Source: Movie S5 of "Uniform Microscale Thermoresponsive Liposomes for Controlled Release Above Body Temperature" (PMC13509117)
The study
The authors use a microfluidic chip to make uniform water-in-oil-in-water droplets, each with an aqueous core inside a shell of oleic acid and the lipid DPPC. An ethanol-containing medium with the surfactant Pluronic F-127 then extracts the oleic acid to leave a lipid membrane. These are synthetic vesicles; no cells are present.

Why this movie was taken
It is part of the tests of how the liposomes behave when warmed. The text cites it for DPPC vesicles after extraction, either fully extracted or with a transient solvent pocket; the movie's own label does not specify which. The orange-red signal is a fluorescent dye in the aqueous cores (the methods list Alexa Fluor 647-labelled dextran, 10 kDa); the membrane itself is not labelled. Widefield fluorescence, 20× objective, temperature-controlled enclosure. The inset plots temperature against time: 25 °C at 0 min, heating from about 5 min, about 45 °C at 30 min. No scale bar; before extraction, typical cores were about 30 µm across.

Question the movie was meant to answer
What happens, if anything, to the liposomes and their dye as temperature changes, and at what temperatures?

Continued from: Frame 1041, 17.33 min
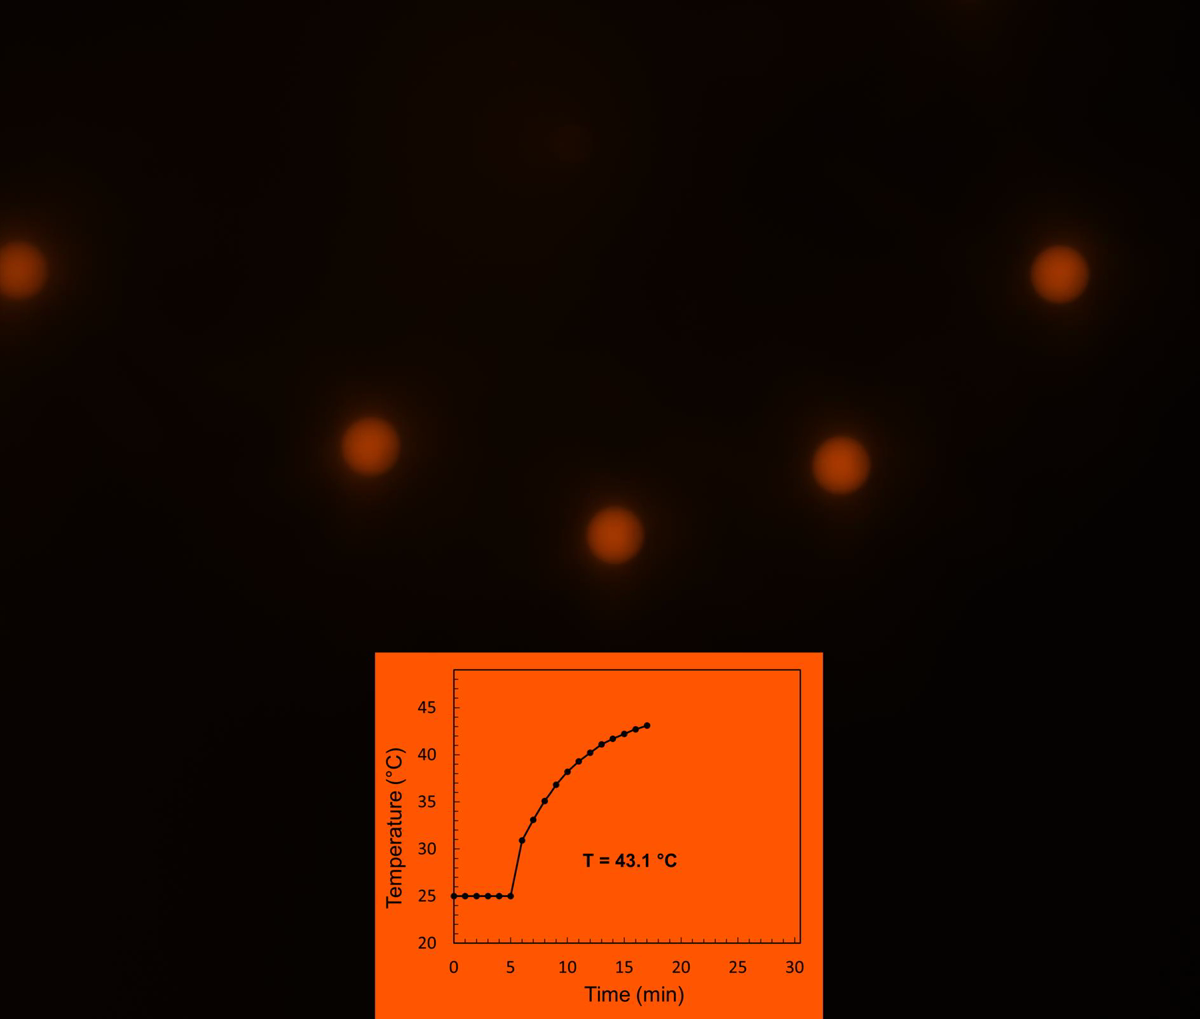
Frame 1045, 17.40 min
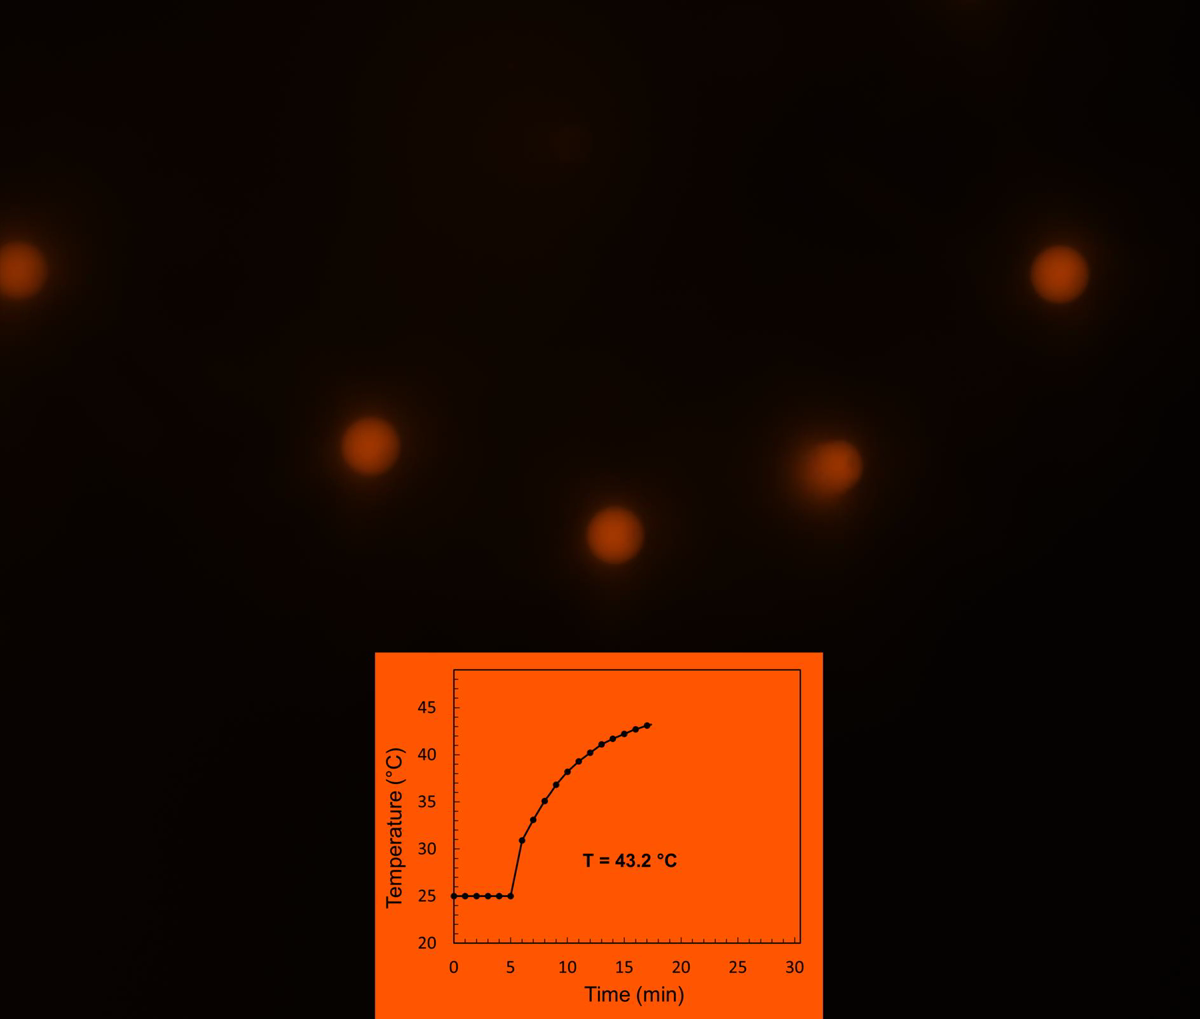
A third vesicle, the lower right one, opens and releases its dye through one side, within about four seconds of still being sharp and round, at a reading of 43.2 °C. Its edge facing the lowest vesicle dissolves into a diffuse cloud while the opposite edge stays sharp, advances about 13% of a diameter toward the leak and leaves a slightly narrower core. This repeats the upper-middle vesicle's failure, strengthening the picture of a local hole with the membrane contracting and squeezing contents out.

These two clouds extend to roughly the same side, the drift direction, but the uppermost vesicle opened nearly the opposite way, so the side is not fixed by the setting alone. The earlier drift, under a micrometre in four seconds, is too slow to have swept the dye there. Perhaps residual solvent or a weak spot sits on that side in these two, or the two agree by chance.

Two of the three failures now lie above pure DPPC's melting point, which suggests the fluid membrane is easier to open, yet four neighbours remain sealed.

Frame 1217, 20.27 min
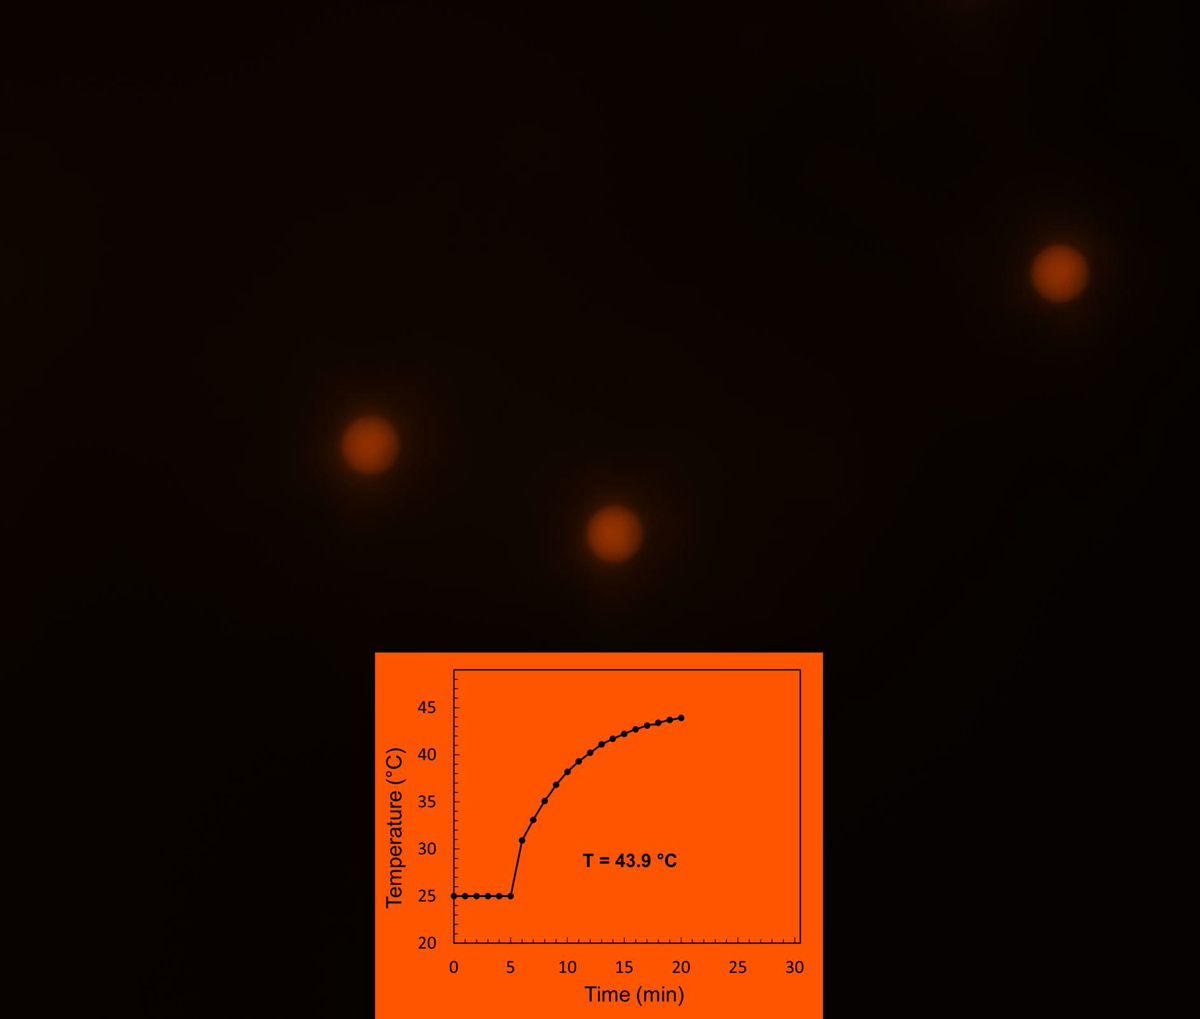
Two more vesicles lose their dye, leaving three of the original seven sealed as the reading climbs from 43.2 to 43.9 °C. The lower right vesicle's sharp far wall sweeps toward the leak, by about a third of a diameter in its first 12 s, until no core is left. Its cloud then thins over about a minute. Unlike the upper-middle vesicle, it keeps no lasting core, so its opening probably stayed wide or the membrane collapsed; two-phase emptying is not general. If the cores are 30 µm across, the cloud widens at an apparent 25 µm² per second, slower than would be expected of free 10 kDa dextran, so some dye may have been released gradually, or the medium or dye moves more slowly than assumed.

The leftmost vesicle opens at about 17.87 min, between the 43.2 and 43.4 °C readings. Its edge facing the group pulls outward while still sharp, then dissolves within four seconds into a glow that spreads and fades over about half a minute, so it ruptured rather than drifting out of view, and probably through its outward side.

Three failures thus cluster at about 42.6-43.4 °C, consistent with melted membranes being easier to open. Yet the survivors stay round and full-sized for two further minutes of warming, dimming together at the earlier quickened pace, so melting appears to raise the risk of failure without forcing it.

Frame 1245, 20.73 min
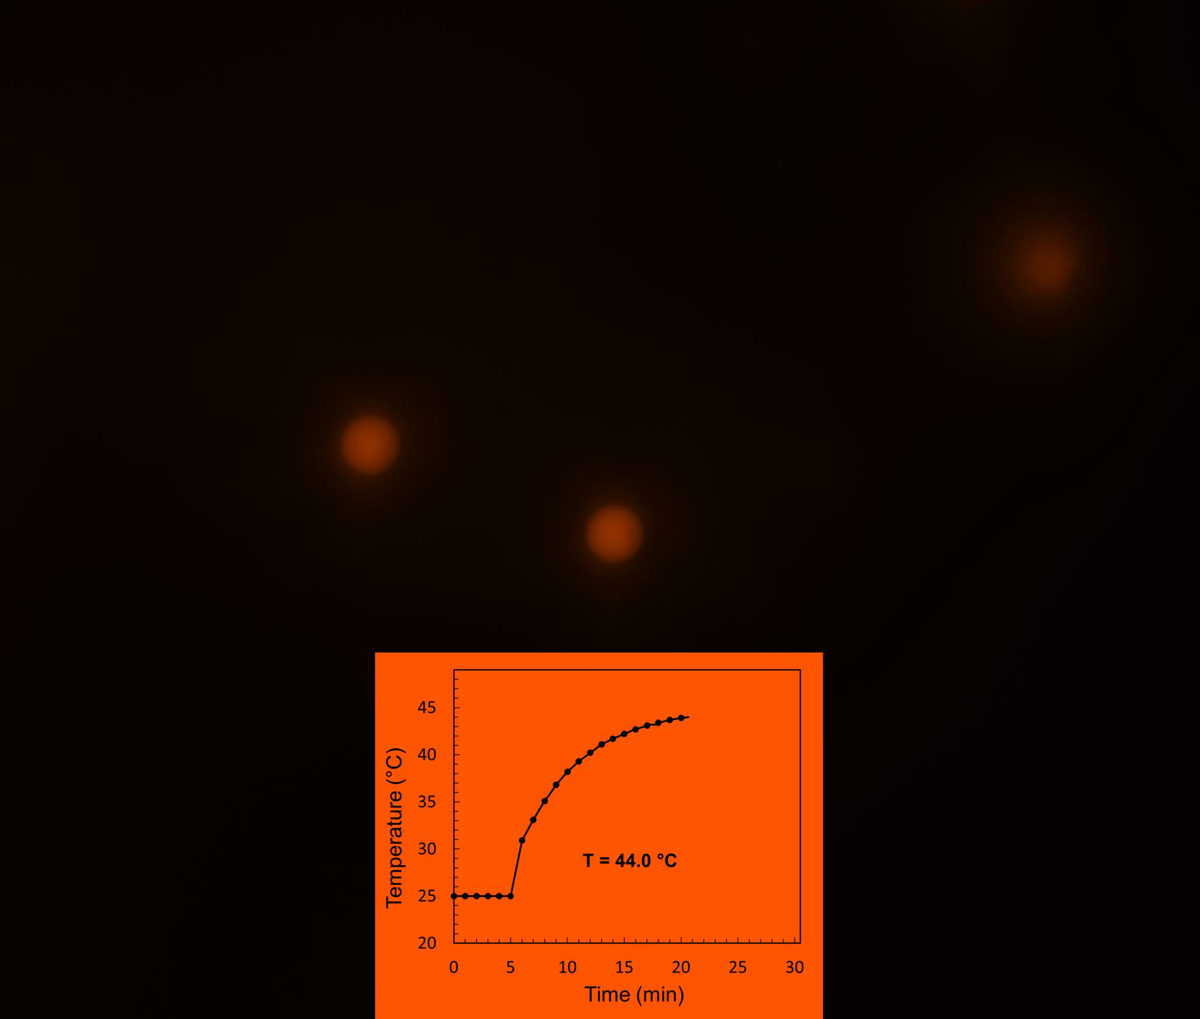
A fifth vesicle, the one farthest right, opens and loses most of its dye within about 10 s, at a reading of 43.9-44.0 °C. It is sharp and full-sized until 20.60 min. About four seconds later its edge toward the group has blurred into a cloud while the opposite edge stays sharp and has advanced by about 14% of a diameter. By 20.73 min only a dim remnant is left inside a broad halo, the whole centred about 0.3 diameter toward the leak. The shift fits a contracting membrane pushing contents out through a local hole.

This vesicle dented briefly at 13.13 min but then held its dye for over seven minutes. The leak also opens away from the dented edge, so the dent was probably not the start of this failure, unless the vesicle rotated.

Three resolved openings above 42 °C now face roughly the same way, and the leftmost vesicle probably did too, but the uppermost opened nearly the opposite way. Weak flow, a temperature gradient or similarly oriented solvent pockets could bias the site without fixing it. The two remaining vesicles stay round and sealed, so failure is still staggered.

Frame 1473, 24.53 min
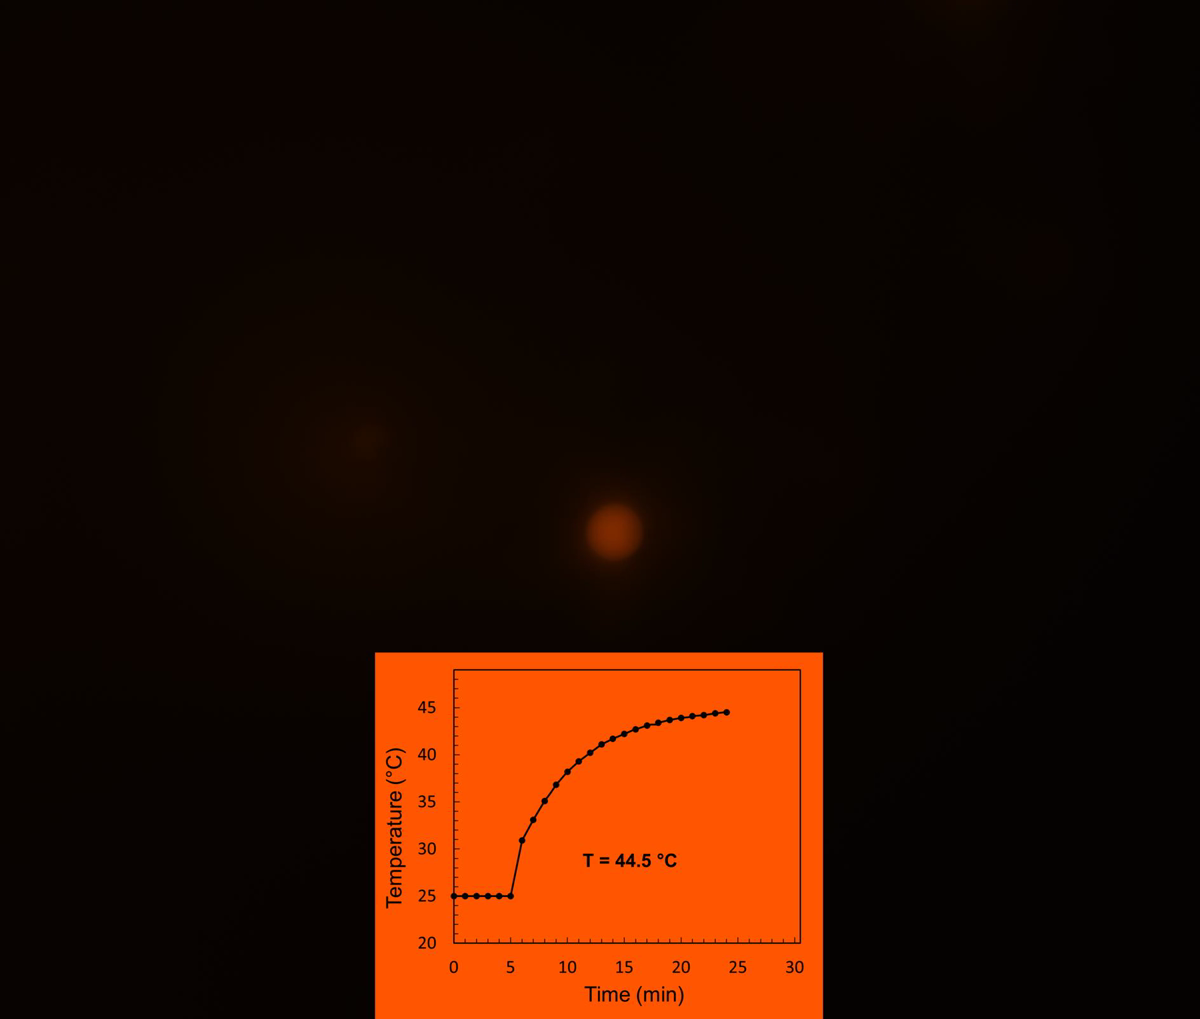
A sixth vesicle, the survivor left of the lowest one, opens at 23.80 min, at a reading of 44.5 °C. Dye spills toward its lower left while the far edge stays sharp and advances by a tenth of a diameter or more in the next several seconds; a narrower core persists. By 24.53 min only a faint speck remains, off-centre in a broad halo, so most of the dye has escaped. This resembles the upper-middle vesicle's contraction around a persistent hole. It is the fourth resolved leak on roughly the same side, strengthening the case for a shared bias, though the uppermost vesicle's opposite opening shows it is not absolute. The farthest-right vesicle's remnant also fades almost completely by 22.00 min, as expected for dextran diffusing away.

The lowest vesicle stays round, full-sized and sealed. Five failures are now spread over about eight minutes while the reading rose less than 2 °C. Instead of each membrane having a fixed breaking temperature, fluid membranes may fail randomly with time, perhaps as residual solvent redistributes or small defects grow. Because heating continues, time and temperature cannot be separated.

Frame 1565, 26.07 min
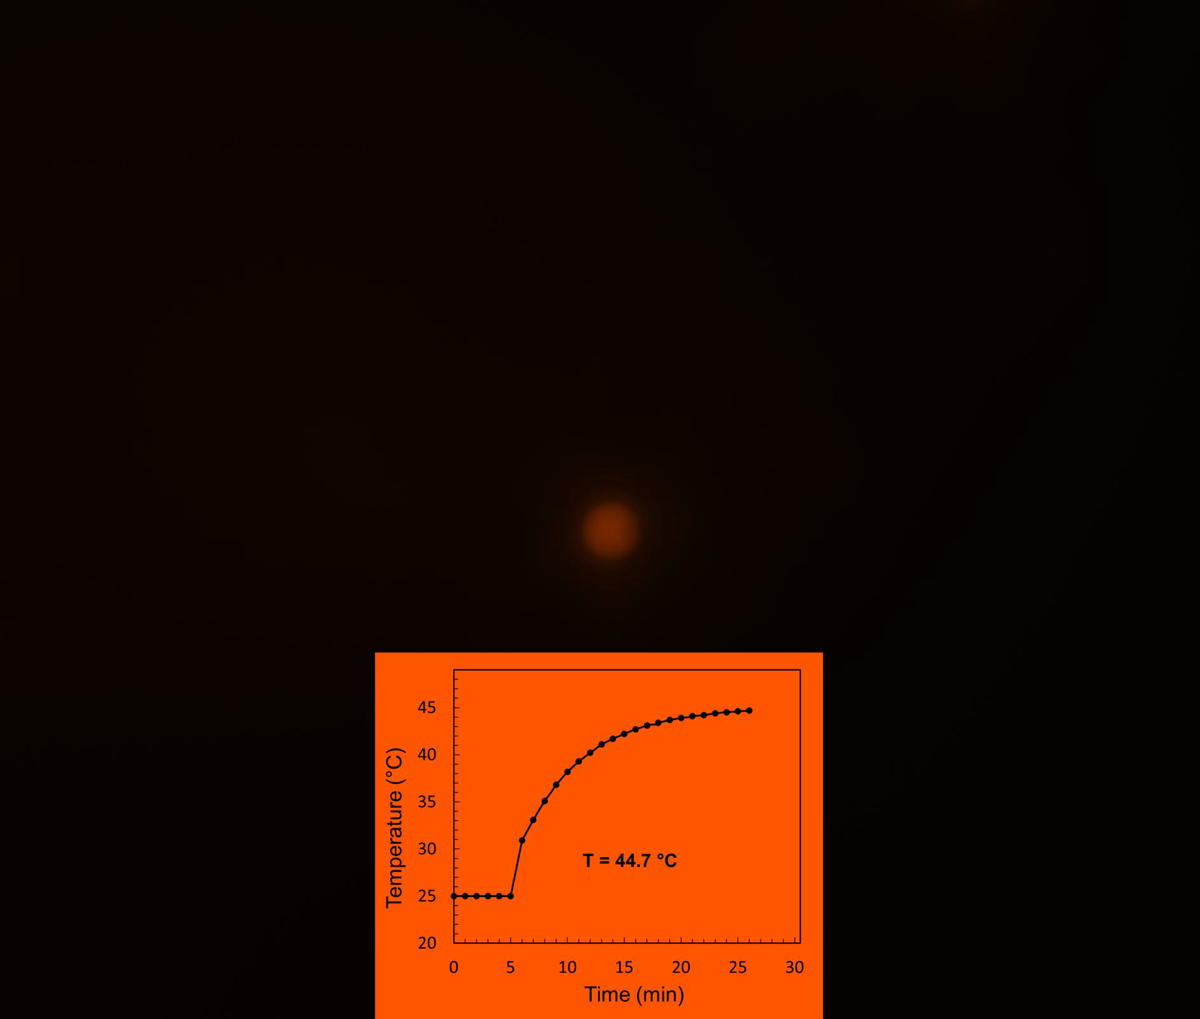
The last sealed vesicle in view, the lowest one, still holds its dye behind a sharp edge as the reading edges from 44.5 to 44.7 °C. Its core keeps its diameter and round outline and forms no cloud. It has now escaped wide opening for about 13 minutes since the reading reached 41.1 °C. If its membrane is nearly pure DPPC and tracks the sensor, melting alone evidently does not force a large hole, so the other failures probably needed an extra weakness such as residual solvent or a defect. Its signal, however, is down to about 45% of the start and still falling by some 5% of what remains each minute, much as in its neighbours before they failed. Bleaching could account for that, but a slow leak cannot be excluded.

The sixth vesicle finishes emptying: its off-centre speck fades by about 25.05 min and its halo thins into the background soon after, far faster than the intact neighbour dims, so dye loss and dilution explain this better than bleaching.

The survivor stays put until 26.00 min, then jumps about 7% of its diameter, roughly 2 µm, toward the emptied vesicle within four seconds. That is too sudden for the weak flow and too large for diffusion. Both edges move together, unlike the earlier leaks, so it may have come unstuck, or its membrane may have just begun to yield.

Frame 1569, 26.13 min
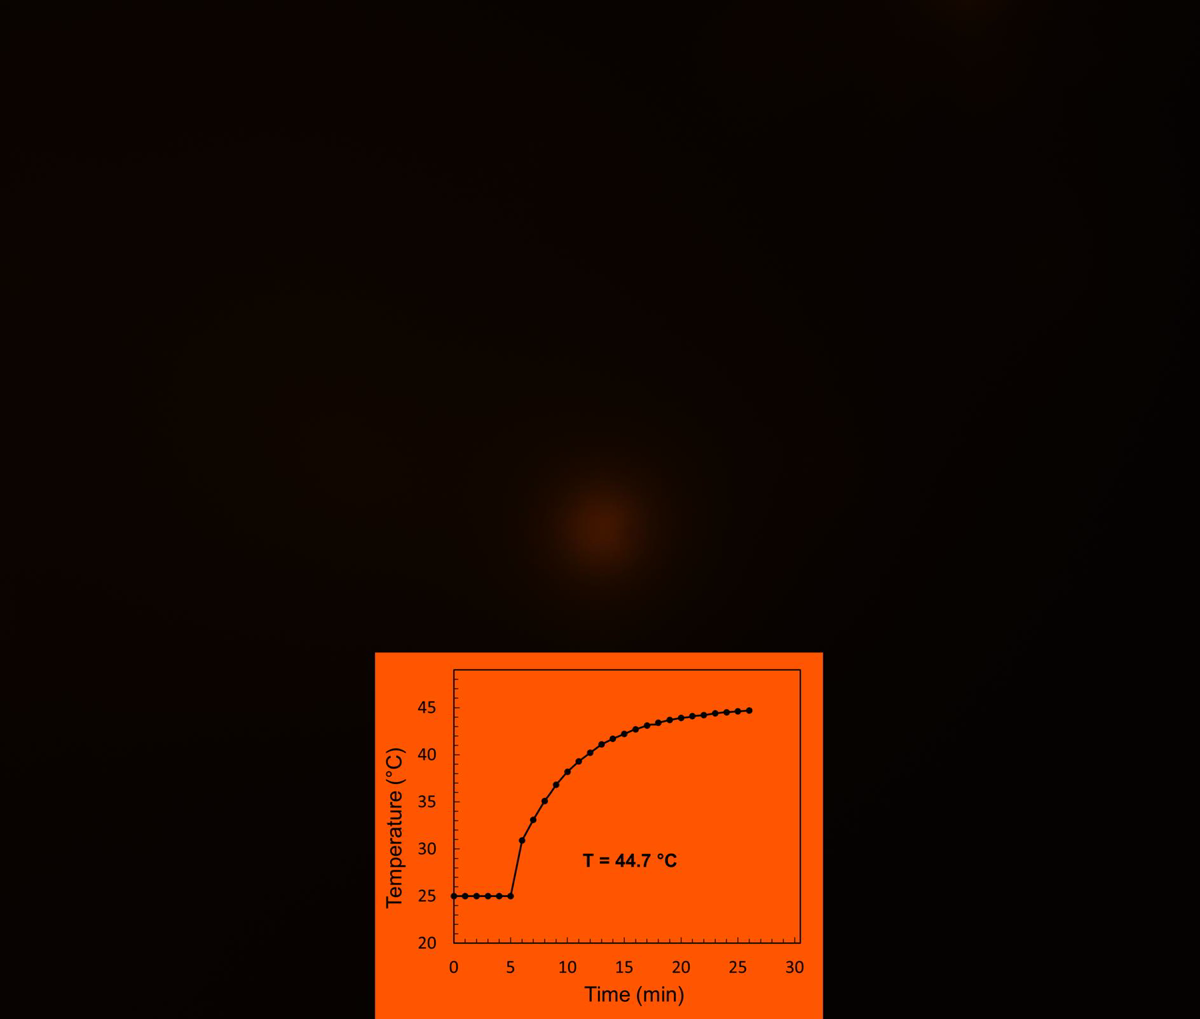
The last of the seven vesicles opens and releases its dye at a reading of 44.7 °C. Its core is sharp at 26.07 min; within four seconds it is a dimmer, nearly round cloud roughly 1.5 times as wide. The dye spreads in this time at least as fast as the later clouds do, so a wide opening or membrane collapse fits better than a slow leak. Unlike most earlier openings, no sharp far edge survives, though a hole facing along the viewing axis could look similar.

The cloud's centre lies about a sixth of a diameter toward the emptied sixth vesicle, broadly the side of the other leaks above 42 °C, and dye gains most on that side. The whole core had jumped the same way in the four seconds before, so that jump was probably the first movement of the failing membrane.

Six of seven failures now fall between about 42.6 and 44.7 °C, spread over ten minutes. This supports delayed, individual failure of presumably fluid membranes, but without a constant-temperature control, heat and time remain entangled.

